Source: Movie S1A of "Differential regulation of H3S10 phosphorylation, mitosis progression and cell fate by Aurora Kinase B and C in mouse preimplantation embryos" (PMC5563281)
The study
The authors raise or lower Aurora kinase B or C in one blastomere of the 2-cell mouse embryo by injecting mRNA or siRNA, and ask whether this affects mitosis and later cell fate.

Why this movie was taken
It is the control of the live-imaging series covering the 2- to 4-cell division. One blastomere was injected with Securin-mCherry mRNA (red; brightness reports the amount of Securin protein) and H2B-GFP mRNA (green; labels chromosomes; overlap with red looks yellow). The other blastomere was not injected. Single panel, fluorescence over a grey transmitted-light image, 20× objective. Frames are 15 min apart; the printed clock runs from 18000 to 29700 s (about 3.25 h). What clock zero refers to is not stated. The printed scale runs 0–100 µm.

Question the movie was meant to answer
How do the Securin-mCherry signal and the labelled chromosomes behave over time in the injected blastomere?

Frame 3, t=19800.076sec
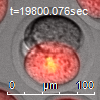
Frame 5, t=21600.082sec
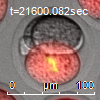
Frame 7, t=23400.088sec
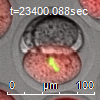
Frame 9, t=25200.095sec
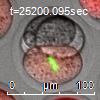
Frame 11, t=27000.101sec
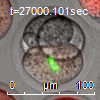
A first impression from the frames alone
Very long metaphase for a presumed control: separase stays restrained through most of securin loss. H2B-GFP spills into the cytoplasm by frame 2, but two chromatin masses appear only in frame 13. The earlier notes therefore put envelope breakdown to anaphase at about 150-180 min, longer than the published two-cell medians cited in the summary. A single plate persists through frame 12. The delay falls mainly after securin destruction has clearly begun, so a simple unsatisfied-checkpoint arrest explains it poorly. A guess is that surplus Securin-mCherry keeps separase bound or competes with cyclin B and endogenous securin for APC/C. Attachment correction or light stress could also contribute. If the reporter itself slows anaphase, every Aurora comparison in this series starts from an altered baseline.

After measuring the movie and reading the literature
Slow control metaphase is real and already published
In this one control mouse embryo the chromosomes wait about two hours in a line while the brake protein securin slowly disappears, which the paper itself reports as typical of its 40 controls; whether the injected securin label causes the slowness was not tested.

A dividing cell keeps sister chromosomes joined until securin, the inhibitor of the cutting enzyme separase, is destroyed. The first reader noticed that this control blastomere waits a long time with its chromosomes in one plate while securin is already falling, and guessed that the securin label causes it.

The guess could not be tested: no movie has an H2B-only cell, a second securin dose or a separase sensor. The timing could be, in 1 of 1 control movie, and it holds. Nuclear H2B spills into the cytoplasm between frames 1 and 2, and two chromatin masses first appear in frame 13: 150-180 min. The plate forms by about frames 4-6 and stays single to frame 12. Red falls visibly from frame 5, is about half at frames 7-9 and 10% at frame 12. Saturation hides the exact start. One bright neighbour keeps its red through frame 12; another dims, so some bleaching remains possible, but it cannot be the main cause.

Of four other securin movies, two reach separation, and both do so only when red is low; two end with a single mass. These are Aurora treatments, not controls.

The source paper already reports this. Figure 1F shows this very embryo separating at 180 min; Figure 1H gives 166 min for 40 controls; the text says separation occurs with 20-30% of securin left.

What the sections I read do not discuss is why these controls are slow. Other labs report 57 and 76.5 min and about 63 min. One sister pair favours the reporter: in the AurkB knock-down film the uninjected cell loses its nuclear body after frame 6 and has divided by frame 11, at most 75 min, while the injected cell takes about 135-165 min. The landmark is unvalidated and the embryo is siRNA-treated. Group data speak against it: in Figure S1D control injected cells divide first about half the time, yet adding only 38 min (AurkC knock-down) makes about 75% divide late. An extra 100 min limited to injected cells should have shown, unless mitotic entry also shifts. I therefore rank a cause common to both sisters, such as strain, culture or light, somewhat higher.

The argument against the checkpoint is also weak here: 2-cell embryos begin losing securin at envelope breakdown, before the spindle is complete, and slowly lose an APC/C target even with damaged spindles.

Conclusion: observation confirmed; duration and securin level already published in the source; reporter explanation untested, about 0.25.

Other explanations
1. Surplus Securin-mCherry holds separase or competes for APC/C: about 30% as main cause. For: known securin-separase mechanism and the single S1D sister pair. Against: Fig S1D control symmetry; oocytes rescued with wild-type tagged securin had normal timing (oocytes, endogenous securin depleted). Not tested: dose. 2. Conditions, strain or light: about 45%. For: would affect both sisters, fits Fig S1D. Against: published medians also come from injected, imaged embryos, and the S1D uninjected sister looks fast. Not tested: exposure, strain. 3. Weak checkpoint or attachment correction: about 20%. The first reader said that falling securin argues against this. That argument is weak here: in 2-cell embryos securin loss starts at NEBD before spindle assembly, and with low nocodazole a cyclin B fragment is lost slowly rather than stabilised while mitosis stretches to about 293 min. Against: the plate is compact by f6, though resolution is poor. 4. Bleaching or focus as the main source of the red loss: under 5%, with the left neighbour's fall noted.

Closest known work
NEAREST: PMC5563281 (opened; source): same embryo, same duration, group data. Left over as new: only the untested question of whether the reporter lengthens mitosis. PMC5575289 (opened, passages): 2-cell NEBD-anaphase medians 57 min (cyclin A2-YFP) and 76.5 min (cyclin B1-Ruby); faster, different reporters, no securin dose test. PMC10965688 (opened, passages): tagged securin in 2-cell embryos, loss from NEBD before spindle completion; control 2-cell mitosis 63.2 (unit printed as %, apparently min; n=51; neighbouring panels use H2B/tubulin/Mad1). Same early securin loss; duration with the securin reporter not found in the passages read. PMC8280194 (opened, passages): excess securin in oocytes must be destroyed before anaphase; a mutant slow to be destroyed delays or blocks exit, wild-type does not; meiosis, not mitosis. PMC3123354 (opened, passages): one-cell embryos, anaphase about 90 min after NEBD. PMC5748970 (opened, passages): no 2-cell duration found. PMC3969274, PMC5454377, PMC12017502 (abstract openings only, not opened).

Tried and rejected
Timing the uninjected sister in the main movie: no clear nucleus, and overlapping outlines suggest it may already have divided or be dividing out of plane, so the best internal control is not testable. S1C sister: the bright body lies at the cell border and is probably not a nucleus. S2 sister: no clear nuclear landmark, divides around f6. Plate widening as hidden early anaphase: minor-axis SD flat from f4 to f12. Focus or bleaching as main source of red loss: rejected through f12, though the left neighbour also dims. S1E red medians jump (81, 82, 32, 47, 49), probably from chromatin mask changes, so that curve was not used. The nuclear-body measure was not validated on an H2B-labelled cell, so the 75-min figure is weak.

